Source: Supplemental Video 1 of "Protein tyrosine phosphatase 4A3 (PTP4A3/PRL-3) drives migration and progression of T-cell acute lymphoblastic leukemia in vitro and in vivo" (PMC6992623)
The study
The authors ask what PRL-3 does in T-ALL, using human cell lines, mouse xenografts and a zebrafish model. In the zebrafish model, one-cell embryos of the CG1 strain are injected with plasmids in which the rag2 promoter drives genes in lymphocytes: Myc to induce T-ALL, mCherry to label the cells, with or without zebrafish prl-3. T-ALL arises in the thymus. Fish were checked every 3 days from 21 days post-fertilization.

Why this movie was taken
The authors examined the vessels of the tail fin in live fish to score the state of the disease. The caption indicates a fish of the prl-3 group (rag2:Myc + rag2:mCherry + rag2:prl-3); a companion video shows a fish with Myc without prl-3. Single panel, red only: mCherry, marking rag2-expressing leukemia cells. Monitoring used a fluorescence stereomicroscope (Nikon SMZ25). The age of this fish, frame interval, duration and scale are not stated.

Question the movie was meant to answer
Where are mCherry-labelled cells in the tail region, and do any of them change position over time?

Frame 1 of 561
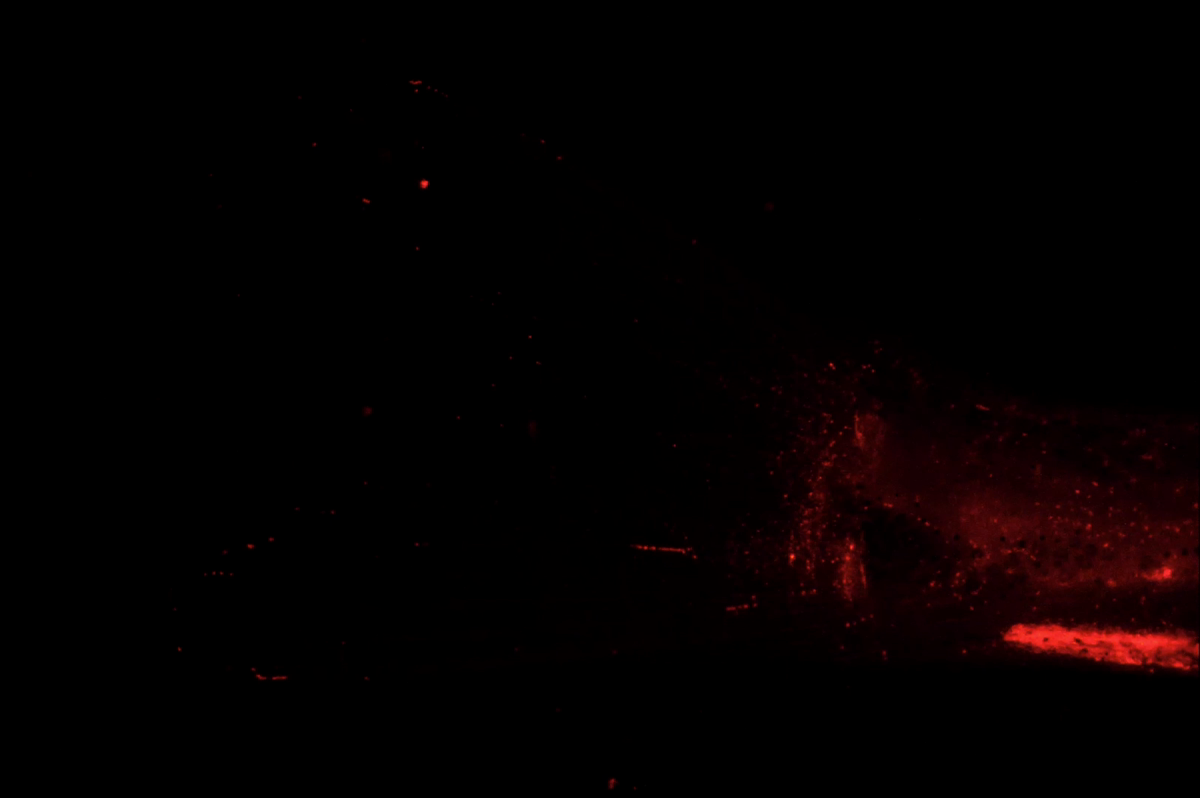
This is the tail of a live zebrafish, with the muscular stalk leading into the fan of the caudal fin. Thin bony rays support the fin, and blood normally runs out along ray arteries and returns through neighbouring veins. Thymocytes switch on rag2 while rearranging their antigen-receptor genes. In this model the promoter instead drives Myc, prl-3 and mCherry, so T-ALL starts in the thymus, far from here. Labelled cells in the tail would therefore suggest spread, and movement along vessels would show that some are circulating.

mCherry-positive, cell-sized spots are already present well away from the thymus. They crowd at the fin base and are scattered through the stalk, but are sparse in the fin. A few form short, beaded lines running roughly along the rays, as expected of cells lined up in a vessel or of one moving cell recorded at successive positions; a still frame cannot separate these.

The intense, blunt-ended band along the ventral stalk is probably not blood-borne cells. It could be muscle fibres, where rag2 transgenes are known to be misexpressed, or a dense leukemic infiltrate. The small dark spots over it are probably pigment cells blocking light. The faint haze may be out-of-focus signal or autofluorescence. Motion is still untested.

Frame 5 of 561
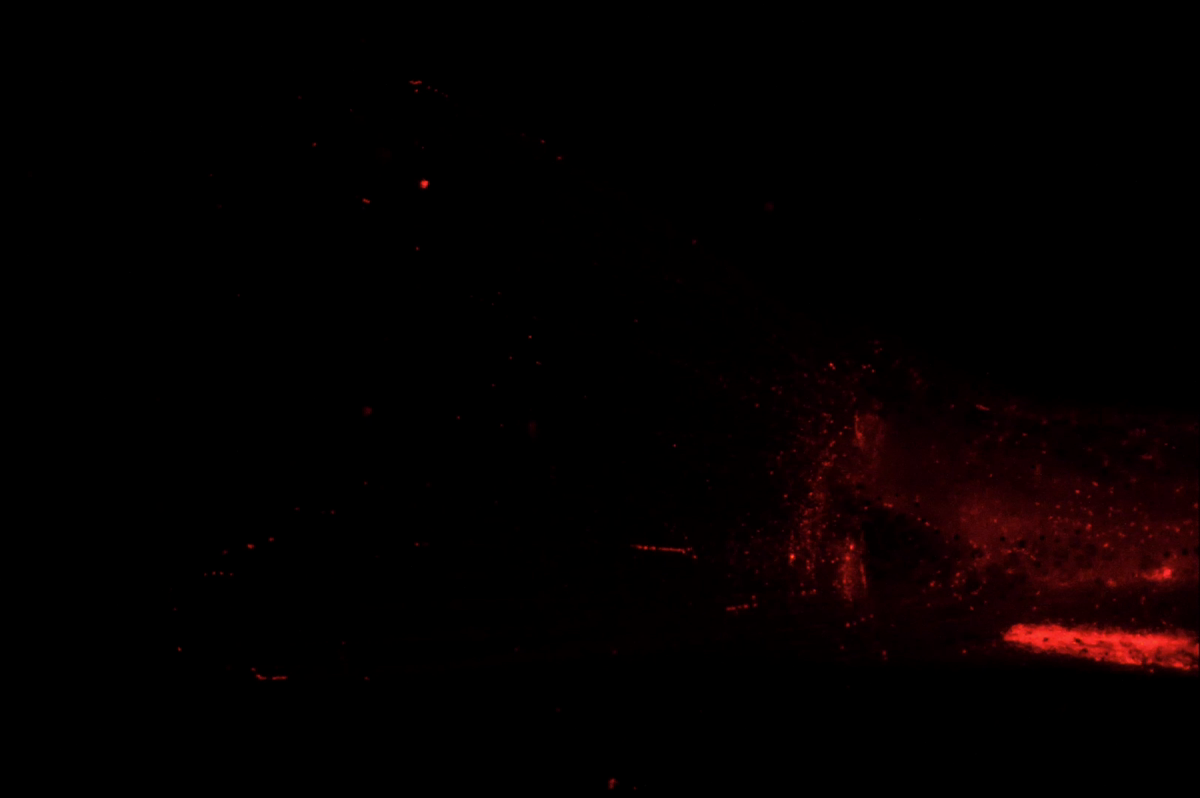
Nothing can be learned yet about whether the leukemia cells are lodged or moving, because frames 1 to 5 hold a single picture of the tail. The mCherry-positive crowd at the fin base, the scattered stalk cells and the few cells in the fin keep the same arrangement only because no new moment has been recorded. Cells fixed in tissue, cells crawling slowly and cells carried by blood would all look equally still here.

Both readings of the beaded lines along the rays therefore stay open: several cells lined up in or beside a ray vessel, or one moving cell recorded at successive positions. The same holds for the bright ventral band, which could be muscle or dense infiltrate. Circulation of labelled cells is neither supported nor weakened.

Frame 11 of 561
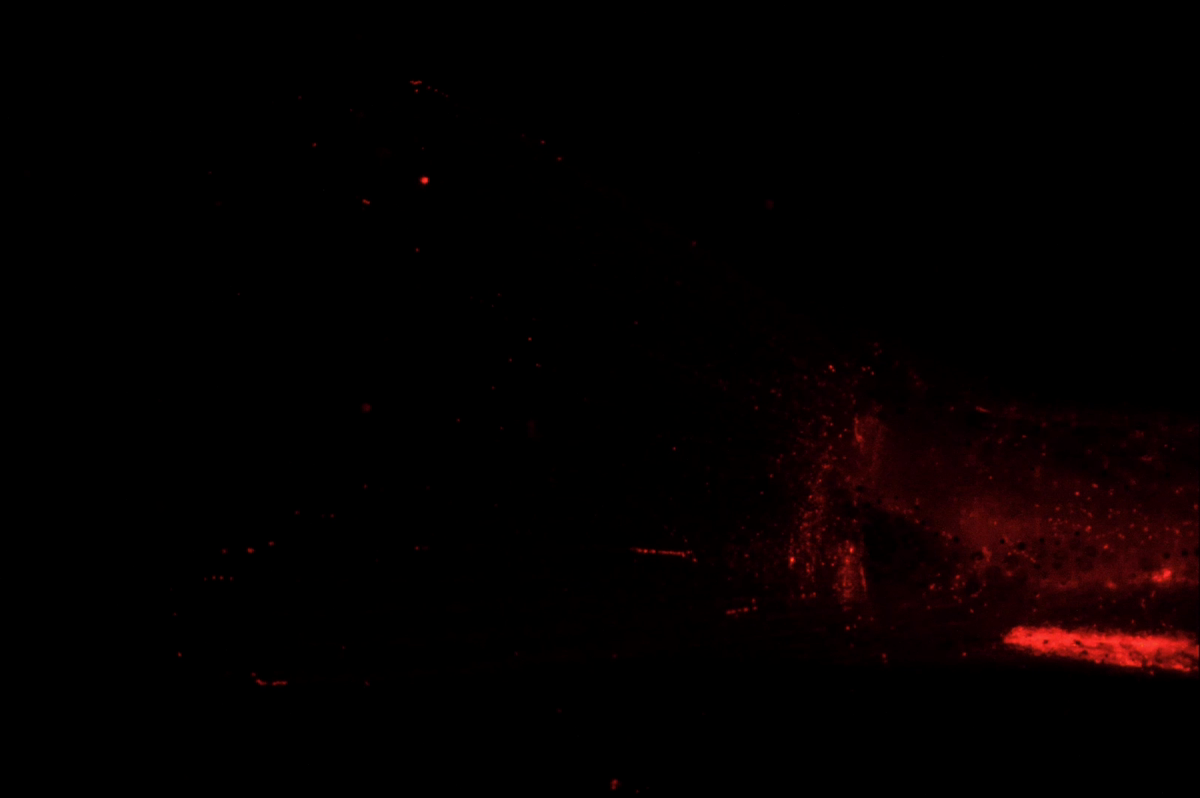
The first new picture of this tail suggests that some leukemia cells are in traffic while most stay with the tissue. The fin flexes very slightly: the beaded lines and nearby cells of the ventral lobe shift ventrally together by about one cell width, the stalk by less, and the dorsal lobe barely at all. The lines keep their beading, so they are fixed to or lodged in the ray tissue rather than being one moving cell.

Once that shared shift is allowed for, the mCherry-positive spots that change place lie on a connected path: the streak above the ventral band, the oblique edge where stalk meets fin, and a dorsoventral arch at the fin base. About one in five spots on this path is no longer where it was, against about one in thirty elsewhere. A focus change would alter neighbouring cells too, so cells carried in vessels are the likelier cause. A single step cannot show which cell went where, so direction is unread.

Two rounded spots over the fin move slightly the opposite way. They could be drifting particles or objects at another depth.

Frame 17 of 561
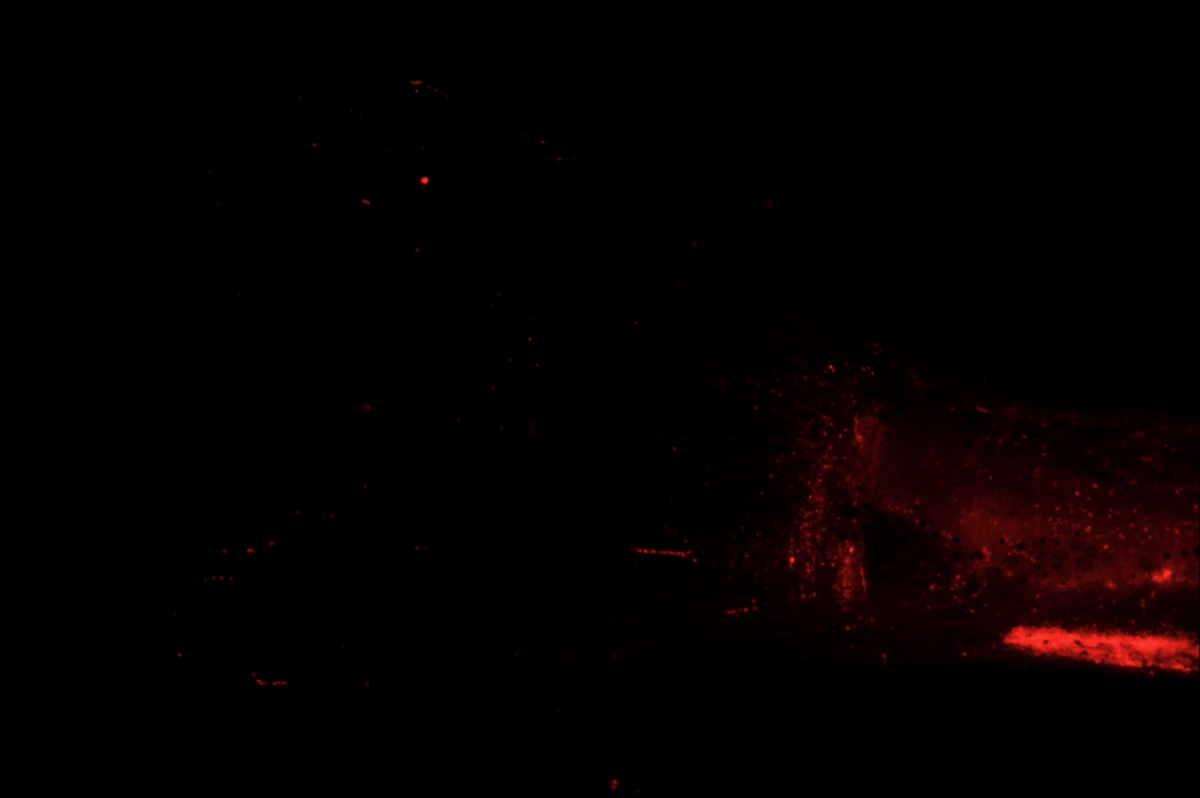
The tail shows nothing new here, because frames 11 to 17 hold one picture. The unchanged spacing of the mCherry-positive beaded lines, the fin-base crowd and the scattered stalk cells is therefore not evidence that the fin has come to rest or that the cells are lodged. The two rounded spots over the fin likewise cannot be judged as drifting or fixed.

The faint differences along the oblique edge between stalk and fin base are only brightness flicker within this held picture, not cells passing. The redistribution of spots along that edge and the fin-base arch at the previous change of picture remains the one hint that labelled leukemia cells travel in vessels.

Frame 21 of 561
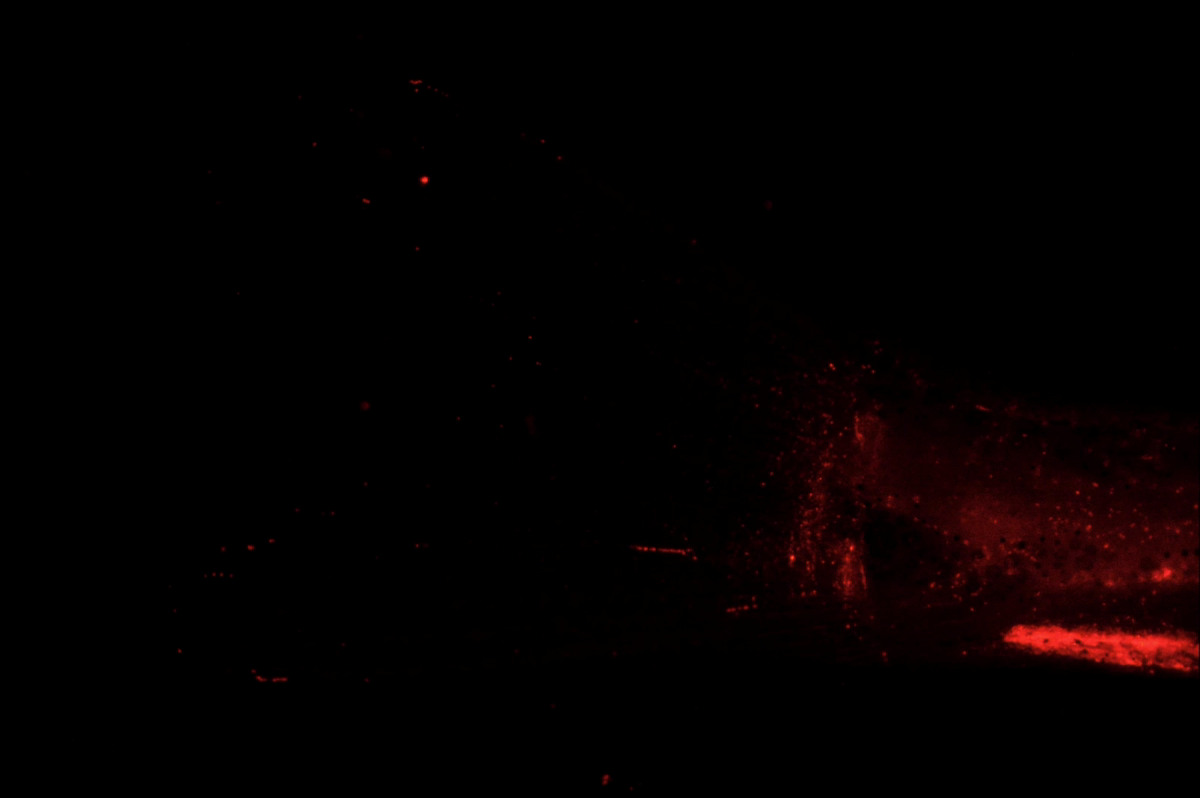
Leukemia cells again change places along the same vessel-like path while the fin flexes slightly in reverse. At the new picture the beaded lines and nearby cells of the ventral lobe shift dorsally together, more toward the ventral side, and keep their spacing, so the fin is carrying them and they are not migrating. A spot beyond the ventral margin moves farther and toward the fin tip, but it could be loose debris.

Along the oblique edge between stalk and fin base, and in the streak above the ventral band, mCherry-positive spots are redistributed once more while stalk cells beside them hold position. The new pattern fits the old one best if the spots on the oblique edge have moved toward the body by about four cell widths and those in the streak by about three. That would be venous return from the fin base into the caudal vein. With one step, neighbouring cells could be mismatched, so circulation is now probable but its direction is provisional.

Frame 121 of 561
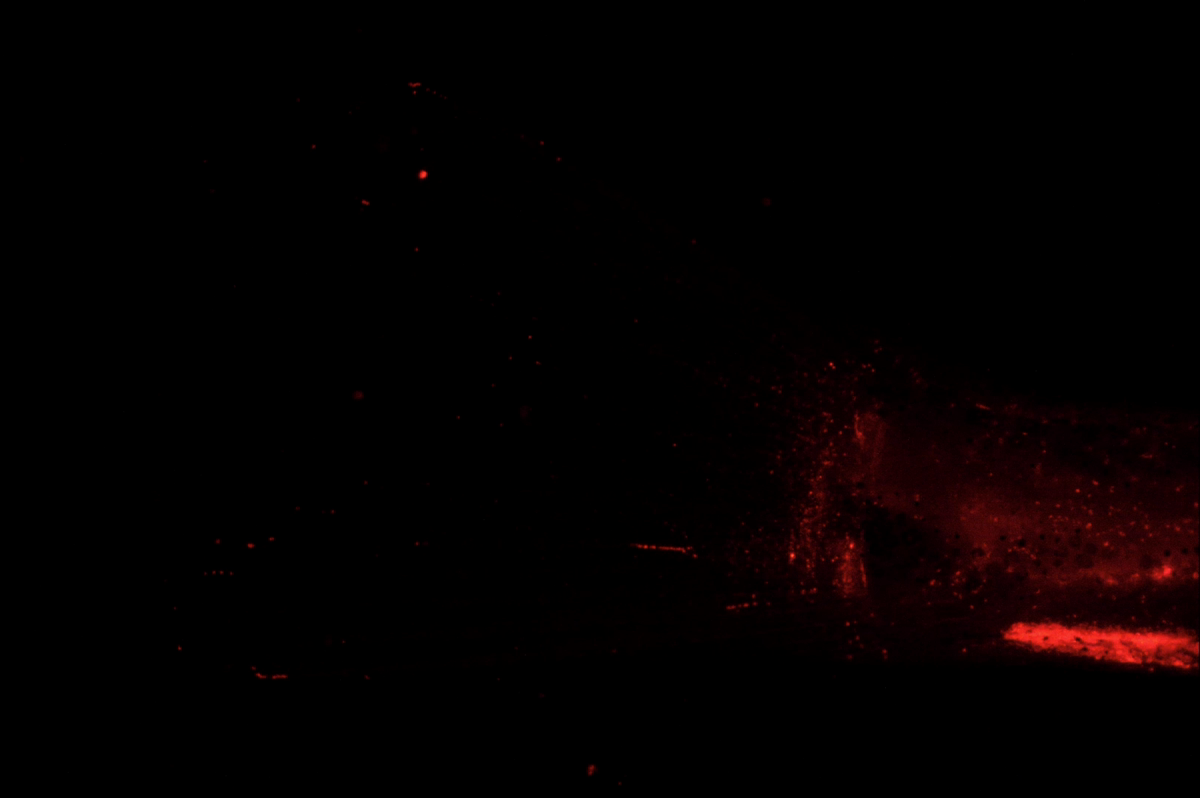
Leukemia cells are circulating through this tail and draining toward the body. Across ten new pictures, mCherry-positive spots along the oblique edge advance bodyward by three to four cell widths per picture, and those in the streak above the ventral band by about two. Clumps in the streak can be followed through several pictures. At the fin base, spots climb the arch from its ventral end to where it meets the oblique edge. This is the layout of a collecting vein: an arch gathering blood from the fin rays, emptying through the oblique vessel into the streak, probably the caudal vein. Slower movement in the broader streak is expected where the channel widens.

The tail rocks almost alternately from picture to picture, perhaps with breathing, but the pictures are too sparse to read its period. The scattered stalk cells, the fin-base crowd and the beaded ray lines keep their spacing and brightness through it, so neither rocking nor focus explains the traffic. Most of these cells are lodged in tissue or held in small vessels, and the ventral band is intact. The two rounded spots over the fin, including the brightest dorsal one, have shifted against the fin cells and are probably loose particles.

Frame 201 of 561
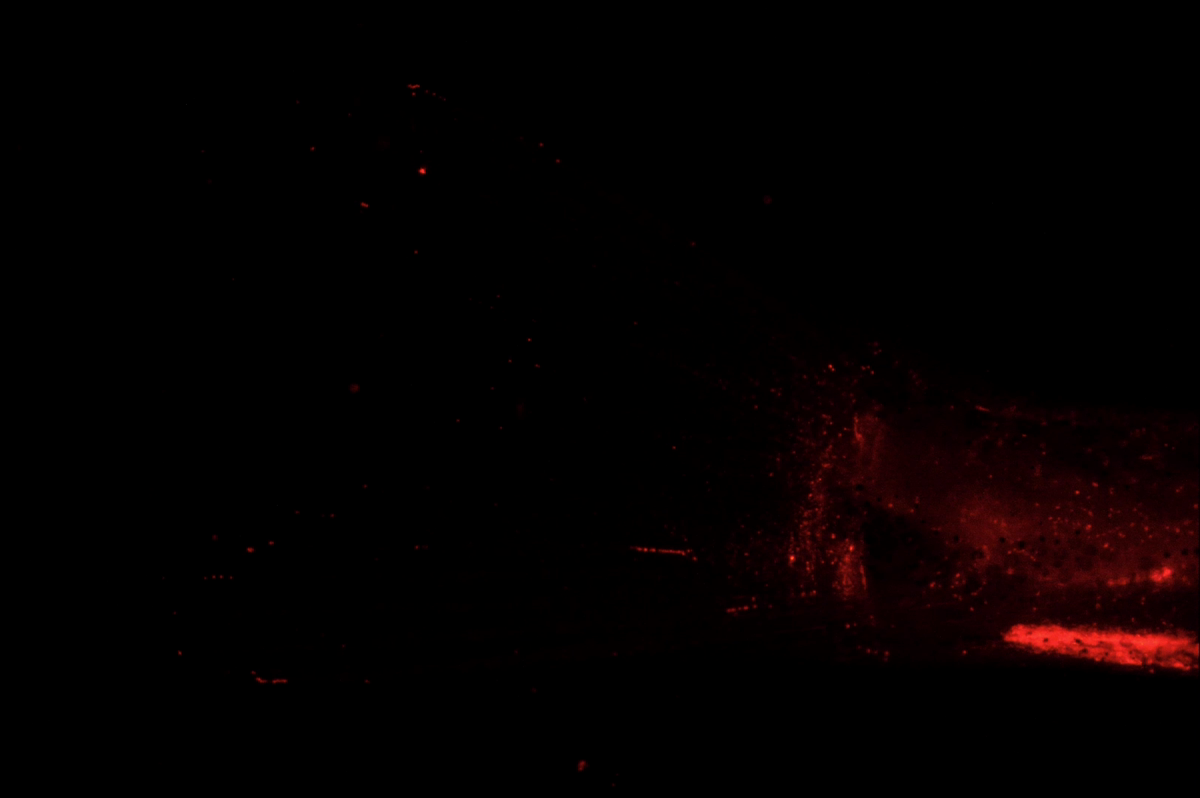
Leukemia cells pass through a vessel hairpin at the ventral edge of the fin base, down one limb and up the other. Late in this interval a short file of mCherry-positive spots appears below the ventral end of the fin-base arch, advances ventrally at the next picture, and by the end has reached the ventral margin of the stalk, beside a spot that was already there. This descending limb probably carries blood outward from the stalk, so the file is not yet returning. Early in the interval, spots beside it move the other way, climbing from near the margin to the ventral end of the arch, as in a vein next to its supply vessel.

Further along, a bright group climbs the arch dorsally, and clumps in the streak above the ventral band move bodyward by about two cell widths per picture, continuing the drainage toward the caudal vein. Its changing beading is therefore moving cells rather than focus. Identities between pictures are inferred from order and spacing, and true speed is unknown because the picture interval is unstated.

Most labelled cells are still lodged: the fin-base crowd, the beaded ray lines and the scattered stalk cells persist, and the ventral band is unchanged.

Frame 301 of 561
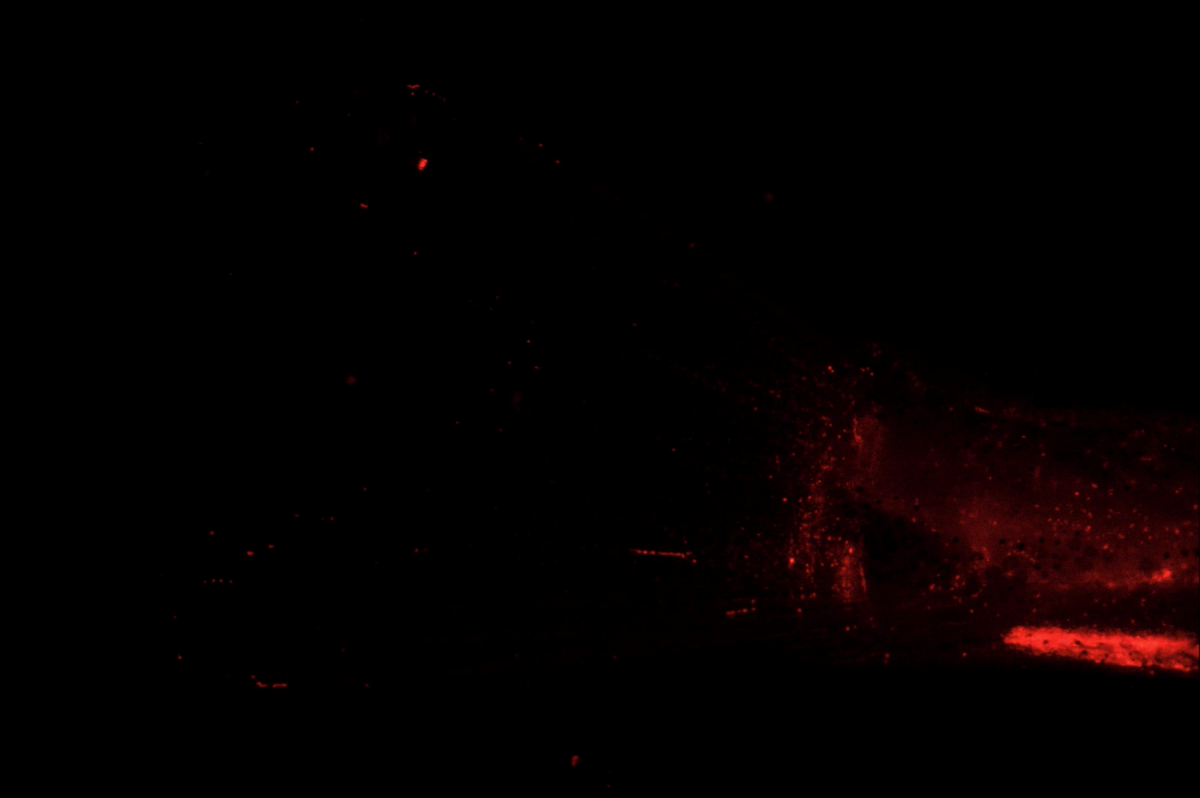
The file of leukemia cells completes the ventral hairpin and turns back up toward the arch, which shows the course of the blood. From the ventral stalk margin the mCherry-positive spots first bunch, then run along the margin toward the fin (frames 211–241), round a second bend, climb dorsally (251–271) and reach the ventral end of the fin-base arch by about 281. The order and spacing of about three cells are kept well enough to follow the group. The margin is left with the spot that was there before them.

Beyond the arch the route continues toward the body: spots along the oblique edge advance by three to four cell widths per picture and those in the streak above the ventral band by about two. The streak is thus a perfused vein, most likely the caudal vein. A couple of labelled cells also enter the base of a fin ray and pause there for a few pictures, so cells in the blood can be held up briefly.

The fin-base crowd, beaded ray lines and ventral band persist. The brightest dorsal spot and one beyond the ventral fin edge drift dorsally while the fin sways ventrally, as loose particles would.

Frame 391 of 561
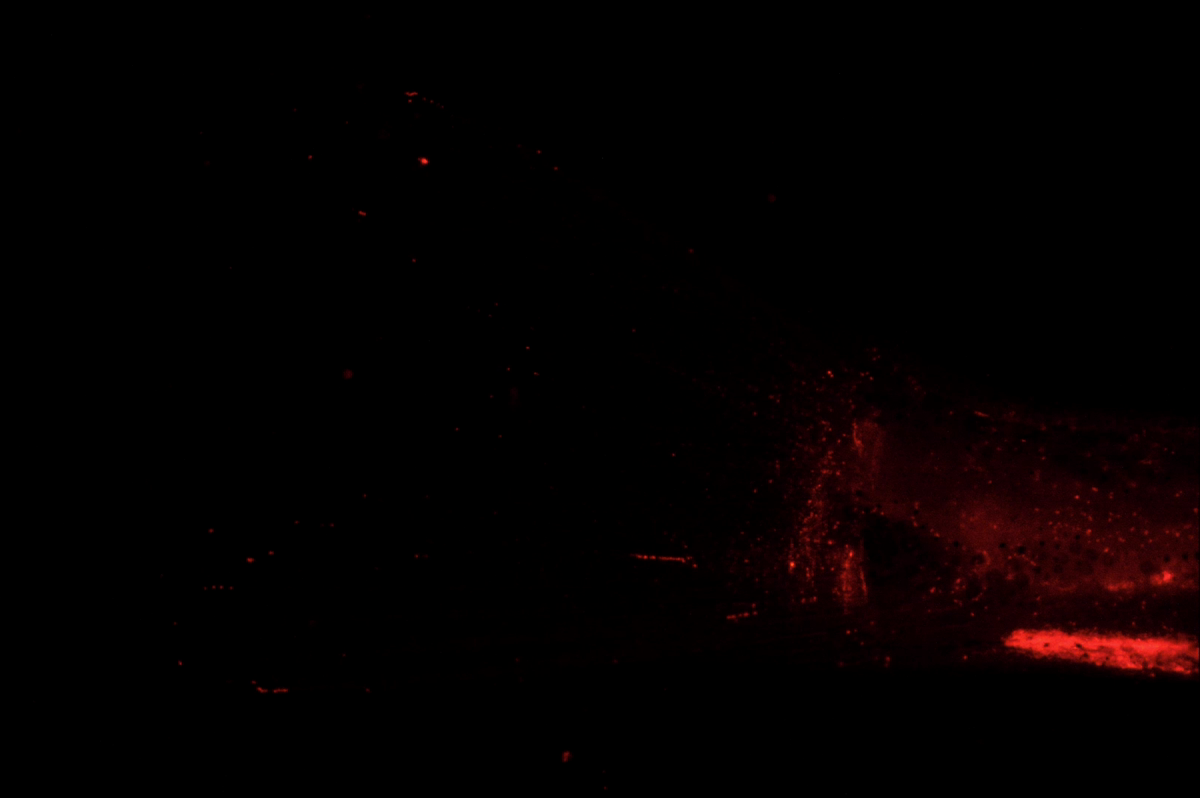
Leukemia cells keep draining from the fin base toward the body while most labelled cells stay lodged. Along the oblique edge, mCherry-positive spots advance bodyward by about three cell widths per picture, even though the tail now rocks about a more ventral position. Near the end of the interval a single cell rounds the ventral hairpin and starts up its return limb, the course taken by the earlier file.

In the streak above the ventral band, one clump moves bodyward from about frame 331 to 361. A second appears fin-ward of the brightest patch around frame 361 and creeps bodyward by roughly one cell width per picture, slower than its neighbours. The streak's loss of continuity is therefore uneven filling of a perfused vein, not a change of focus. A group of cells moving more slowly than the stream may be clumped or rolling along the wall, which this movie cannot tell apart.

The fin-base crowd, beaded ray lines and ventral band persist, with the ventral lobe displaced further ventrally. The spot beyond the fin edge also moves with the rocking but keeps shifting against the tissue, so it is probably debris stirred by the water or loosely tethered.

